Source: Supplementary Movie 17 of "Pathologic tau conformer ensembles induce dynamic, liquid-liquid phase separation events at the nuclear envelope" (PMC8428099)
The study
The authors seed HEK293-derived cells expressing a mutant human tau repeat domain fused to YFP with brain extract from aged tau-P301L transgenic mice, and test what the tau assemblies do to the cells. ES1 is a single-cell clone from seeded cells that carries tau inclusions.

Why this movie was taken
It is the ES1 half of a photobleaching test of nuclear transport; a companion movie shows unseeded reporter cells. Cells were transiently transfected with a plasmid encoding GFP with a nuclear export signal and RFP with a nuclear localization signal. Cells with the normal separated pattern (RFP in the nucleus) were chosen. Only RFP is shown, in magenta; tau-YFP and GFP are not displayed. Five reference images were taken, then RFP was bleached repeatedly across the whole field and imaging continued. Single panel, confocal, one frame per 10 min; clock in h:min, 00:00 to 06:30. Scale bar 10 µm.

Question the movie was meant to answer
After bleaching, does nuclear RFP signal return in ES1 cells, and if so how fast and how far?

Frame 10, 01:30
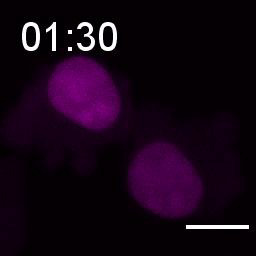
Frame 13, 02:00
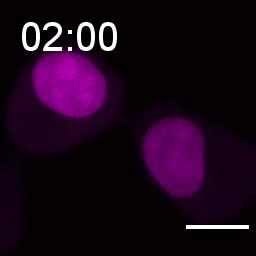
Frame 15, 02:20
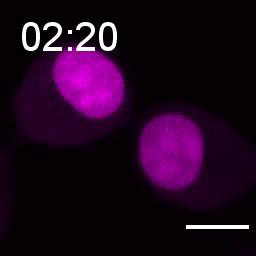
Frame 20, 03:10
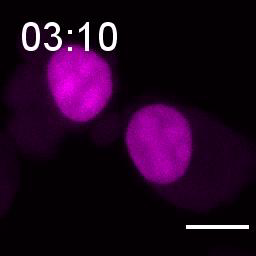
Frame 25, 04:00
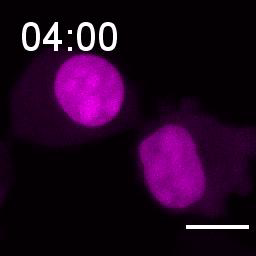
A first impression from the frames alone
Blebbing comes in recurrent spells separated by fully smooth intervals. Seen: this cell is lobed around 01:20-01:30, 02:10, 03:00-03:10, weakly 03:40-03:50, 04:10-04:50 and 05:40-06:10, with smooth outlines between. The spacing is roughly 40-55 min at first and longer later. Established: single blebs usually last a minute or so, so ten-minute frames catch active spells, not individual blebs. Inference: the cortex may switch between quiet and contractile states like a relaxation oscillator (Rho/myosin or calcium), in a cell that otherwise stays alive and keeps making and importing reporter. Aliasing of faster or irregular blebbing could produce a false rhythm. The background does not mention this behaviour.

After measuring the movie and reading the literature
Irregular blebbing after bleaching, in probable control cells
After a whole-field bleach, two neighbouring cultured cells lose their ruffled spread shape and bulge on and off for hours with no demonstrated rhythm, and a published figure appears to show these same two cells as the unseeded control rather than the tau-inclusion line named in the movie legend.

Cells that lose their grip on the dish often bulge: the membrane lifts off the cortex in round blebs that retract within a minute or so (established knowledge). The first reader saw the left cell do this in spells. That is real: with the display brightened, one cell shows six spells between 01:20 and 06:10, smooth in between, and an outline measure agrees from 01:40 on. Its cut-offs were set after looking, and it also flags ruffled pre-bleach outlines (7 of 10), so telling blebs from ruffles rests on the eye. The first spell lies in blocky frames.

The neighbour has lobes too, in three shorter spells. Whether the two cells bleb together is unresolved: 4 of 5 frames overlap by eye (p=0.25), 7 of 8 by the rule.

The oscillator idea is not supported. Onsets are 50, 50, 40, 30 and 90 minutes apart, no more regular than random switching (P=0.39 and 0.47). Dropping the weak spell gives 50, 50, 70, 90, which looks more orderly, but so few spells decide nothing. Ten-minute frames cannot show that quiet frames are quiet, and no Rho, myosin or calcium signal exists.

Identity matters more. The legend calls these cells ES1, but Fig. 7c appears to print the same two, matching by eye in 7 of 7 panels, in the row marked Ctrl, and the cells of Movie 16 in the ES1 row. Recovery agrees: up to 57% and 79% here, 16% and 9% in Movie 16 (saturated reference), while plotted ES1 cells finish near or below 20%. Probably the movie files or legends are exchanged (inference). This blebbing should not be read as a tau effect.

The cause is untested. Both cells were spread before the bleach and rounded after it, and Methods describe repeated whole-field bleaching, so light damage is plausible, at about even odds. Against it, neither main cell of Movie 16 clearly blebs after the same bleach, though compression makes that a weak negative, and one unseeded, unbleached, division-like cell in Movie 3 has lobes at 02:40 and 03:30. Movie 15 shows terminal blebbing with collapse, unlike the intact nuclei here.

The passages and figures I opened (Fig. 7, Fig. S7) do not report or plot the blebbing. The nearest opened papers describe agonist-driven HEK293 blebbing (PMC3443220) and delayed light damage (PMC4611486). As biology this is ordinary; the apparent label exchange is the useful by-product.

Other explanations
1. Ordinary blebbing of loosely attached HEK-type cells, transfection stress or culture drift, independent of bleaching, about 35%. For: 1 unbleached, unseeded rounding cell in Movie 3 has lobes that come and go; 0 of 2 bleached cells in Movie 16 clearly bleb. Against: the change in both cells here follows the bleach, but that is one movie.
2. Slow relaxation oscillator (Rho/myosin or calcium), about 5%. For: smooth and blebby states alternate; without the weak spell the intervals look orderly. Against: interval spread is what random switching gives; no Rho, myosin or calcium signal; 10-min frames cannot separate quiet from missed blebs.
3. Tau-inclusion toxicity or ES1 state, about 4%. For: the legend says ES1, and the paper reports apoptosis markers in ES1. Against: Fig. 7c and recovery level point to Ctrl.
4. Early apoptosis, about 4%. For: Movie 15 shows blebbing over hours in 1 collapsing cell, and left nuclear RFP falls to 79% of its peak. Against: intact nucleus, repeated return to a smooth outline, smooth at 06:20-06:30. Death after 06:30 cannot be excluded.
5. Focus or compression artefact, about 2% from frame 11 on. For: blocks in frames 6-10, a shared intensity step at 14 and the largest nuclear changes at 23-24, all in spells. Against: lobes are discrete, several micrometres wide, and absent in other frames at the same intensity.

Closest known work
Nearest opened: PMC3443220 (passages). Same: HEK293 cells show ROCK-dependent blebbing that can be apoptosis-independent. Differs: substance P agonist over minutes, no hours-long spells in the passages read. Left as new: only that 1 cell (and less clearly its neighbour) blebs in separated spells over about 5 h after a bleach.
PMC4611486 (opened passages): some irradiated cells stay motile and die hours later, others freeze at once. Same: delayed light damage. Differs: super-resolution doses, viability scored, no blebbing passage returned.
Not opened, search result only: PMC3179504, rapid transient ROCK-dependent blebbing in U373MG; PMC11378911, excitable Rho dynamics in retraction; PMC4328143, contractility fluctuations trigger a stochastic switch to stable-bleb motility.

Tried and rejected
Rhythm test against random two-state switching: no excess regularity, low power. Left-right synchrony: depends on scoring (4 of 5, p=0.25 by circular shift; 7 of 8 by rule), unresolved. Edge-gradient focus measure: fell steadily with brightening, so it is useless as a focus test. Movie 16 comparison: dimming Movie 17 alone keeps 14 of 14 blebby frames with 0 of 16 false, but adding JPEG compression flags all 16 smooth frames; the rule also flags 10 of 19 frames of the upper Movie 16 cell (frames 13-31), which therefore cannot be read either way; segmentation there mixes the two touching cells. First script crashed. Movies 6 and 10 lack usable free margins. No calls remained for computer registration of Fig. 7c or for further figures.

